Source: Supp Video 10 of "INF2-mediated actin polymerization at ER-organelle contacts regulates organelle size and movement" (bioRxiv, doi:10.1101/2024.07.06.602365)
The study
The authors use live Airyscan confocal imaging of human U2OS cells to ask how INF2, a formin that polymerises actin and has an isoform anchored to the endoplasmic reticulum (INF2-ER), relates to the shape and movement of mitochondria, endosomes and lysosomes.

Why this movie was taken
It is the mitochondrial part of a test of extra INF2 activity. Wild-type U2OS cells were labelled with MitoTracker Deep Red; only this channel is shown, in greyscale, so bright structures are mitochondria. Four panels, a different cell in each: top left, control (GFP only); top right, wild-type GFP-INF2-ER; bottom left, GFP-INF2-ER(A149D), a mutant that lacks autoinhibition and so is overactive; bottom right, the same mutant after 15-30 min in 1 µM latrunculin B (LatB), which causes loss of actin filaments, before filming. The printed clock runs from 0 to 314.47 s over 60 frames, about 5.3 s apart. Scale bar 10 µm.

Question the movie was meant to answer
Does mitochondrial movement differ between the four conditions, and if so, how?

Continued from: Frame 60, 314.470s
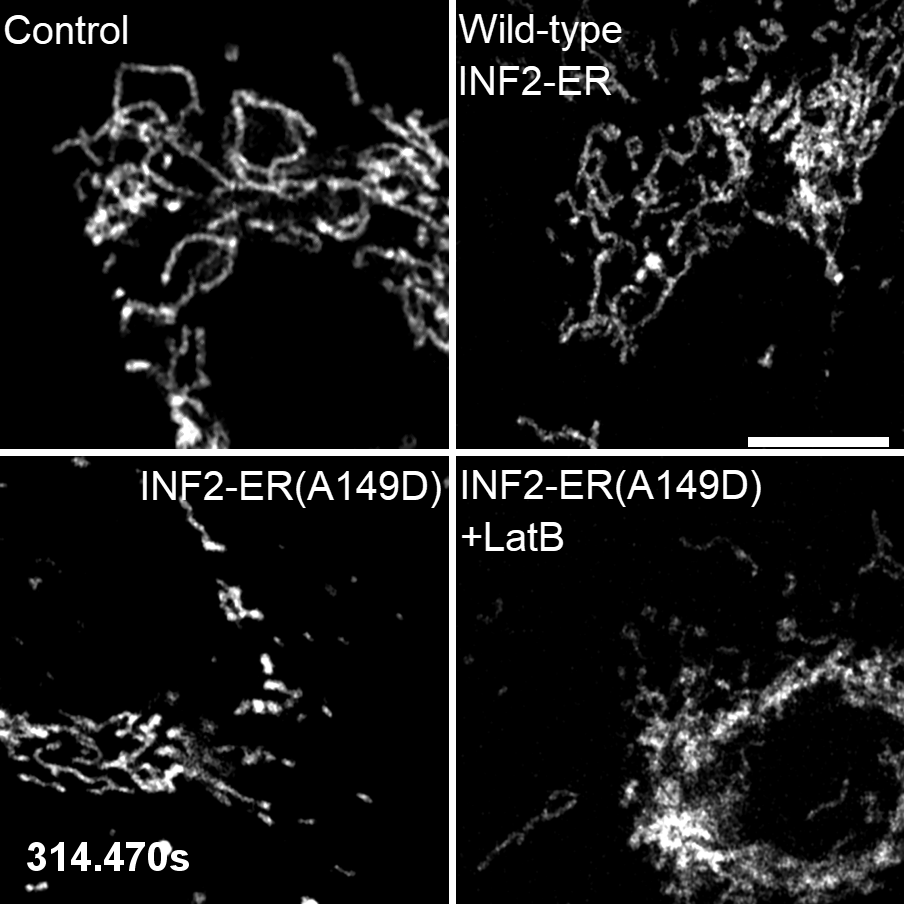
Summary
In U2OS cells, motors, membrane tension and tethers together set mitochondrial position and shape; in other work, microtubule motors move mitochondria, while actin can restrain them or help divide them. Here, control mitochondria bent, looped and changed contacts throughout. A tubule near the presumed nucleus arched by 165 s and was ring-like by the end, and a fine tubule appeared at about 277-282 s and was nearly gone by 314 s. Wild-type INF2-ER mitochondria flexed and formed small loops within a stable layout, and one drew out a brief thread at 245 s. A149D mitochondria were short from the start and mostly held position; one rod split into two adjacent pieces by 165 s, a candidate division. In the LatB-treated mutant cell, a long outlying mitochondrion slid back and forth, joined a neighbour end to end at about 128 s, travelled outward as one tubule until after 208 s while its inner end folded over, then drew back by 245 s as the fold closed into a loop. The perinuclear mass stayed in place while its outline loosened. No join or separation proves fusion or division. Motors probably drove the travel, but they were not imaged.

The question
Yes, movement differs between these cells, but the movie answers only partly. Over 43 s intervals, about 40% of sampled control segments shifted more than 0.5 µm, against 10% with wild-type INF2-ER and 1% with A149D, whose rods moved mostly by about 1 µm or less in the whole movie. With LatB, about 40% of outlying mutant segments shifted that far, although that cell is noisier. This fits excess actin filaments restraining mitochondria, with loss of filaments releasing them. Two cautions follow from other movies of the same study. Untreated control cells there scored only 7% and 17%, so this control is a lively one; the wild-type cell lies in the ordinary range, while A149D lies below it. A LatB-treated cell without the mutant scored 39%, so LatB may raise movement by itself, and its effect here need not mean removal of INF2-made actin alone. The panels show one cell each, with no movement before LatB, no LatB-treated control and no visible actin. Focus changes (the control view shifts abruptly at about 256 s) and starting shape also limit the comparison.

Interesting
1. Most isolated A149D rods creep slowly, some 0.5-1 µm outward in the region beyond the bundle, while a few below it creep 1-2 µm the opposite way, at roughly 0.1-0.35 µm per minute. Opposite directions argue against whole-cell or stage drift; slow actin flow is a guess. Imaging actin, microtubules and a stationary reference such as the substrate, with and without motor inhibition, would test it.

2. The LatB-treated cell's long mitochondrion changes direction several times, and after joining a neighbour it folds its inner end during the outward run, before the far end retracts. The order argues against retraction starting the fold; a motor on the inner tip or a local tether could do it. I am sure of the order, less of the mechanism. A photoactivatable matrix marker would test the fusion; imaging microtubules and ER alongside, then acutely inhibiting kinesin or dynein, would test the folding.

3. One bright, round body about 1.4 µm across in the wild-type INF2-ER cell stays within about 0.5 µm of its place throughout. It could be a swollen mitochondrion, a tight tubule cluster or an organelle taking up mitochondria. Its persistence is clear, its identity unknown. Matrix and outer-membrane markers, a lysosome marker, z-stacks and correlative electron microscopy would identify it; comparing many control cells would test any INF2 link.

